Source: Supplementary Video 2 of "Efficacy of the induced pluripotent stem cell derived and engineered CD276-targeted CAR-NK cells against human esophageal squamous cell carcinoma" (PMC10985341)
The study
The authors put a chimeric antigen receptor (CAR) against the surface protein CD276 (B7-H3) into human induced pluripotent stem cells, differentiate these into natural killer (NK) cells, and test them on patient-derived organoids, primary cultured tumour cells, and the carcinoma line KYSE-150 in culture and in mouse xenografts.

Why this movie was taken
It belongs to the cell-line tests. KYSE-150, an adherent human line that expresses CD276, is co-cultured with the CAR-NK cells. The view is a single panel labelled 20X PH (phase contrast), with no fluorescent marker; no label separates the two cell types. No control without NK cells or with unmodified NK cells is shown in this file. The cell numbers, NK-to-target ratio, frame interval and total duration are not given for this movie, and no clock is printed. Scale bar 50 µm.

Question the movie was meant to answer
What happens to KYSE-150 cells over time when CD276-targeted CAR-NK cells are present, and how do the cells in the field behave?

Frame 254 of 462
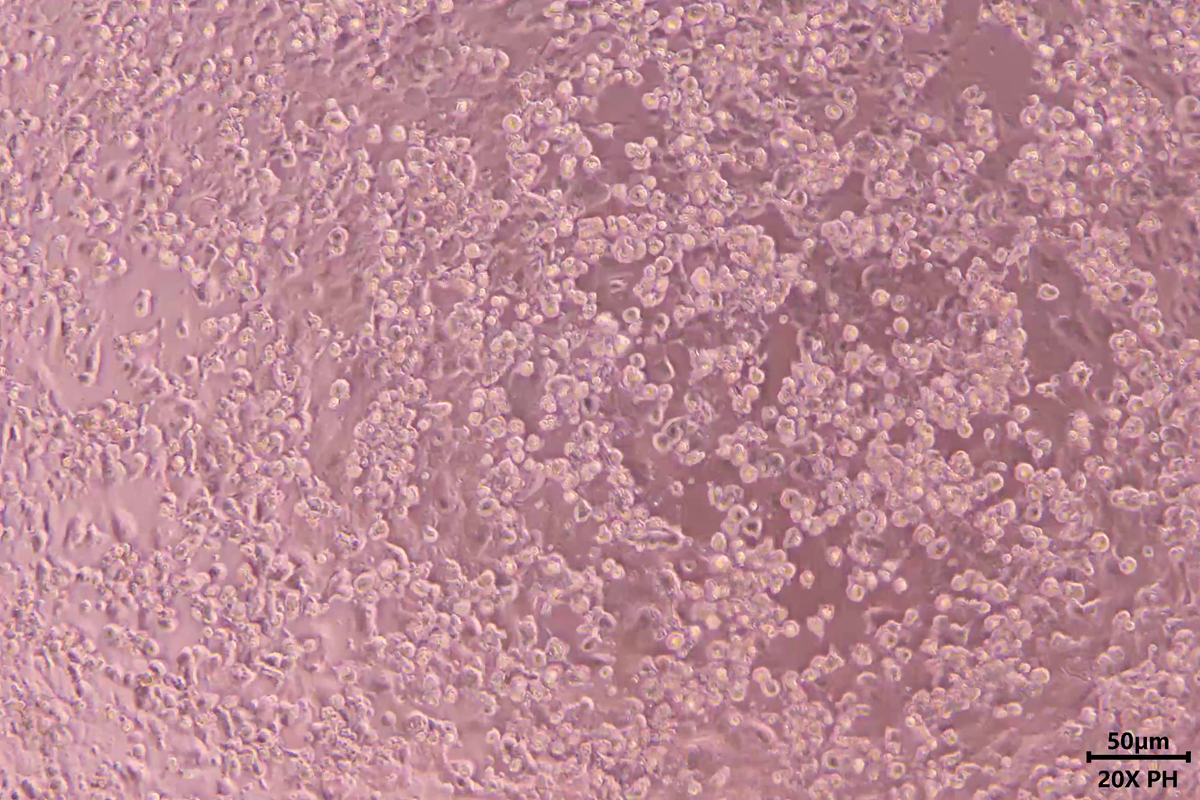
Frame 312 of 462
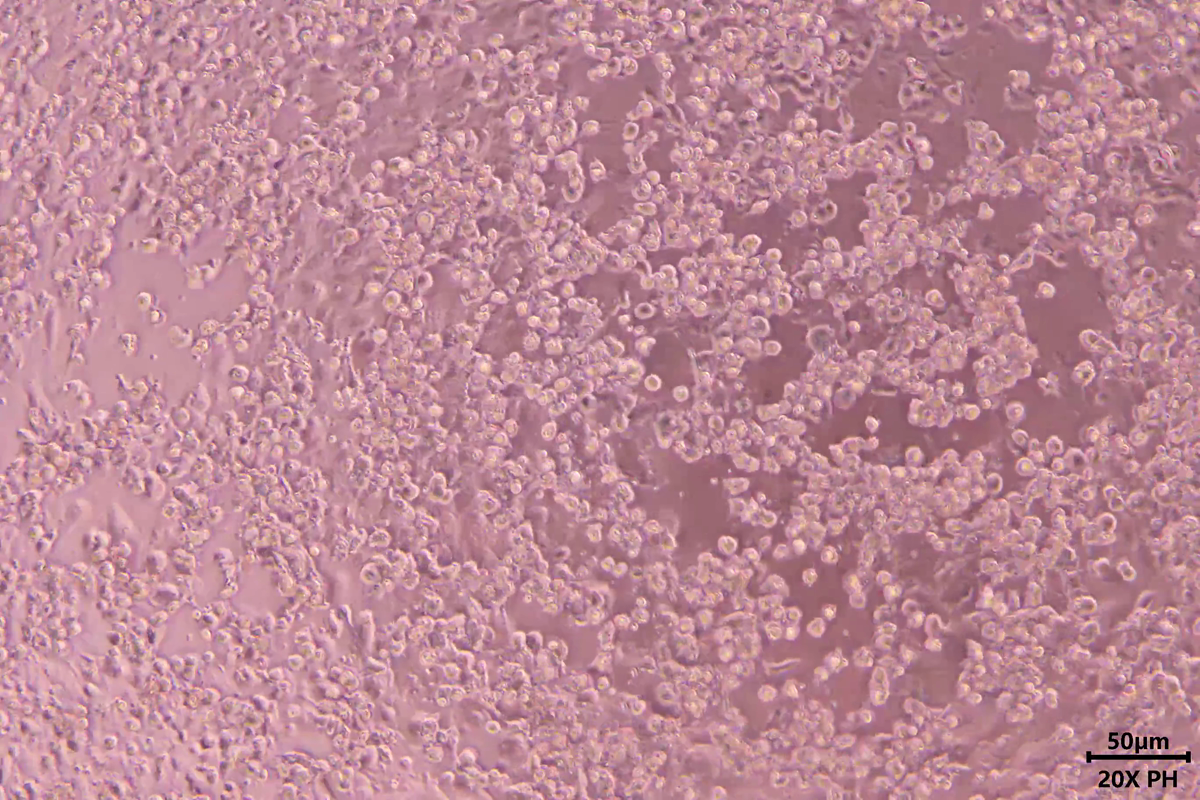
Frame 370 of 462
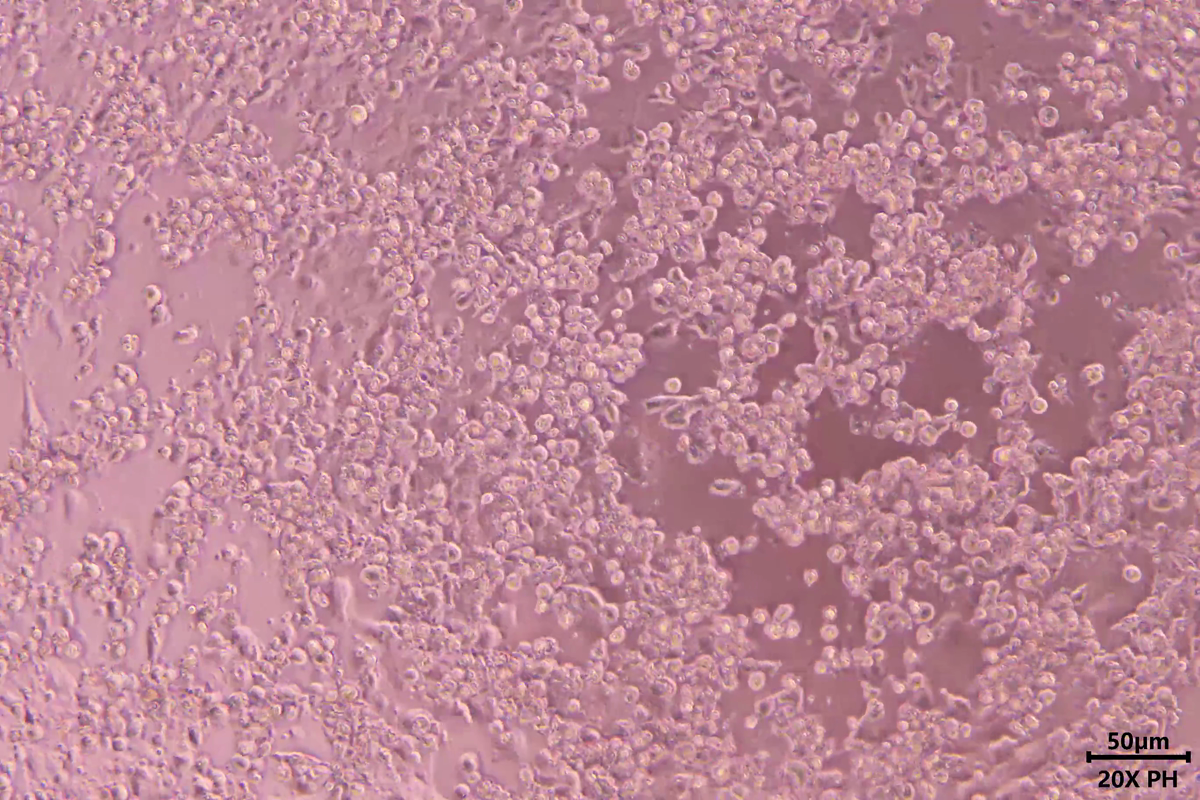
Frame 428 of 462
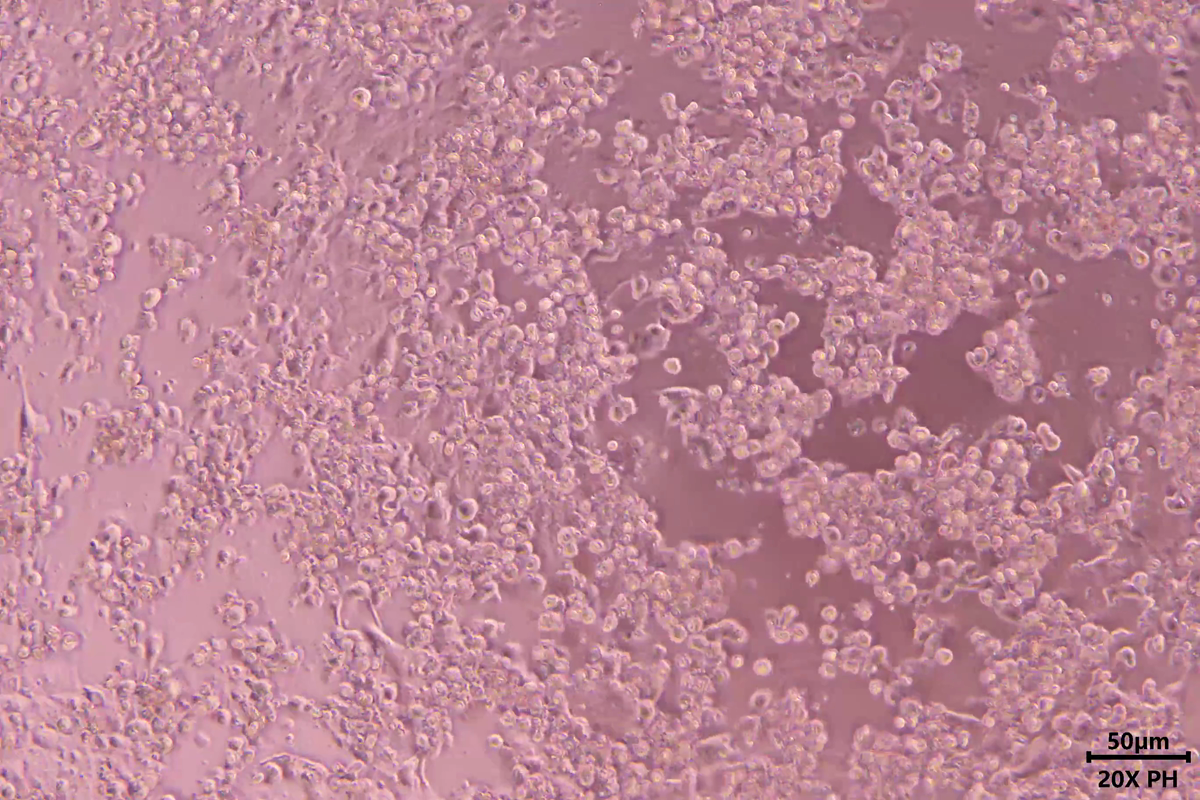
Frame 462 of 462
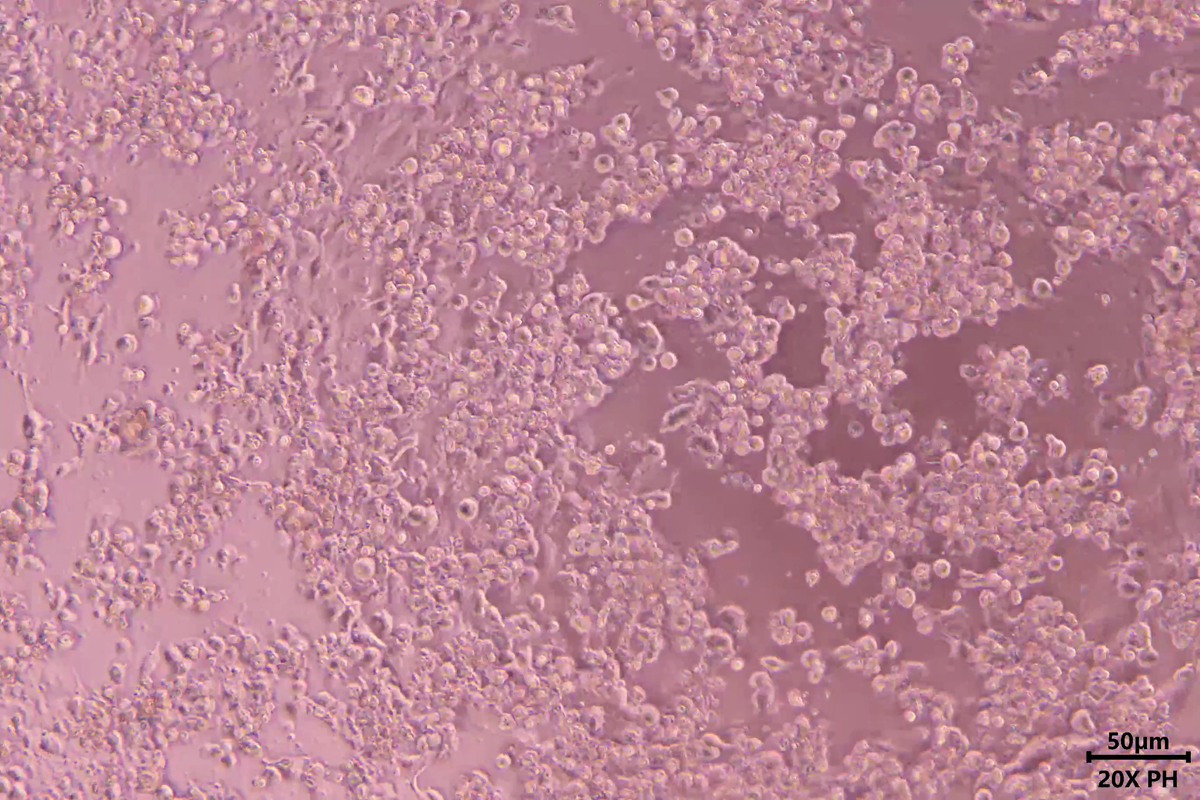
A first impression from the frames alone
The mixed cell layer opens by a dewetting-like retraction, not only by removal of single cells. Seen: rounded gaps with clean edges open right of centre (about 317-343), the cells between neighbouring gaps thin into bridges, a bridge breaks (about 382-409), and the freed column rounds into an isolated clump. At 343 the upper gap edge is nearly straight, and before that an angular cell was stretched between two clusters. Inference: cohesion among round cells, plus tension in remaining tumour cells, may exceed hold on the dish once enough anchors are lost. Killing would then cause a mechanical instability that clears more ground than the number of killed cells. Later loosening of the clump suggests that the adhesions are dynamic.

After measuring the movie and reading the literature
Killer-cell layer opens gaps; one strip rounds
After most flat cancer cells have gone from view, the remaining mass of mostly round cells opens gaps and one strip cut off between two gaps rounds into a clump, but the cells move together only over one or two cell widths and no fast snap-back is seen, so regrouping of sticky crawling cells fits better than a stretched sheet pulling open, though neither cause was tested.

What could not be tested comes first. There are no cell labels, no culture without NK cells or with unmodified NK cells, no adhesion block and no bridge cutting. Cause and mechanism are therefore inferred.

What is seen. Early on, round cells lie over spread KYSE-150 cells; in the central-gap crop most spread cells are gone by frame 60-120. Much later, gaps grow among packed round cells on the right, from 0.10 to 0.27 of the area between frames 265 and 460. I followed one gap, one bridge and one freed strip, and all are as the first reader described. The strip's aspect ratio falls from about 3, inflated by neighbours, to 1.1-1.3 at nearly constant area. Debris stays within a few pixels, so drift does not make this.

Is it dewetting? A tense film should move together behind its edge. In this movie edge and cell motion correlate at 0.34 at 9 µm, about 0.24 at 15-22 µm and 0.04 at 30 µm, where a synthetic coherent warp gives 0.86 falling to 0.43. Video 3 is similar, 0.35 falling to 0.11 against a control of 0.85 falling to 0.36. The gap opens, stalls and its upper edge fluctuates, and in every 15-frame interval loss is 0.6-1.0 of gain, part of it mask flicker.

What speaks for tension. After the lower link parts, the freed tip is drawn in about 6 µm over 8 frames, in one direction. Its speed, about 1.5 px per frame, is within the range of background cells (median 1.0, upper limit 2.2), so there is no snap, but the frame interval is unknown. Coupling over about 20 µm is real. Rounding, however, is one event of one here and is not general in Video 3: 6 of 15 elongated islands became rounder, while 7 of 20 compact ones elongated.

Best reading, about 65%: sticky, crawling round cells regroup after the attached layer has failed, leaving gaps. Tension-driven retraction stays possible at about 18%, removal in place at about 12%.

The paper gives Video 2 only a caption, and no figure I opened shows gaps or clumps in this assay. The nearest paper opened reports LFA-1/ICAM-1 clustering of activated T cells. This is a new case of known behaviour, of modest interest: cleared area in such cultures may partly reflect aggregation. Labels, a no-NK control and LFA-1 blockade would settle it.

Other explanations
A. Tension-driven, dewetting-like retraction of a cohesive sheet: about 18%. For: smooth gaps, thinning bridge, one strip of one followed rounds at near-constant area, tip drawn in after the break, edge and cell motion coupled to about 20-25 µm. Against: weak coupling that fades where the control does not, stalled and returning edge, tip speed within the background range, no consistent rounding in Video 3 (6 of 15 v. 7 of 20 elongating). A real recoil could be faster than the unknown frame interval.

B. Death or removal in place as the main cause of the late gaps: about 12%. For: early loss of the flat layer; slope of only 0.2-0.3 leaves room for single cells leaving. Against: around the central gap (1 of 1 followed) cells are seen moving aside. Deaths were not counted, so this is not excluded elsewhere.

C. Artefact or slow medium flow as main cause: about 5%. For: debris shifts up to about 6 px and summed registration about 10 px across the movie. Against: the central gap's edges move apart by tens of px in opposite directions.

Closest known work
Nearest opened: PMC6143661 (passages read): activated CD8 T cells form LFA-1/ICAM-1 homotypic clusters, in tumours and in vitro; blockade de-clusters them. Same: lymphocyte aggregation in a tumour setting. Differs: T cells, no gaps in a layer. Left as new: only a description of such regrouping with gap opening in a CAR-NK and KYSE-150 culture, by look, in one movie.

PMC7669268 (passages read): CTLs and human CAR T cells swarm to targets by CCL3/CCL4. Same: collective gathering of killer cells. Differs: directed recruitment to tumouroids.

PMC13469578 (passages read): model of hole formation in cell monolayers. Same: holes from collective motion. Differs: intact epithelium, long-range correlated motion.

PMC8786814 and PMC11908352 (abstracts in search only, a check, not opened): active wetting of epithelial tissue. Classical cell-monolayer dewetting papers are recalled from memory and were not found.

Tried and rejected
First masks treated flat cells as background, merged the clump with the field, or filled enclosed gaps; their clump and gap values are not used. A check edge run (r 0.28 at 20 px, 0.08 at 50 px, only 12 or fewer advancing edges, no control) was redone in a check. Central-gap area is unstable because it merges with its neighbour from about 416, so radial distances were used. Automatic island tracking in Video 2 found 0 tracks, missing even the visible clump, so it counts neither way. Video 3 cluster sizes fall, but illumination changes too. Registration failed once on a version error. Deaths and cell types were not counted: without labels they would be guesses.

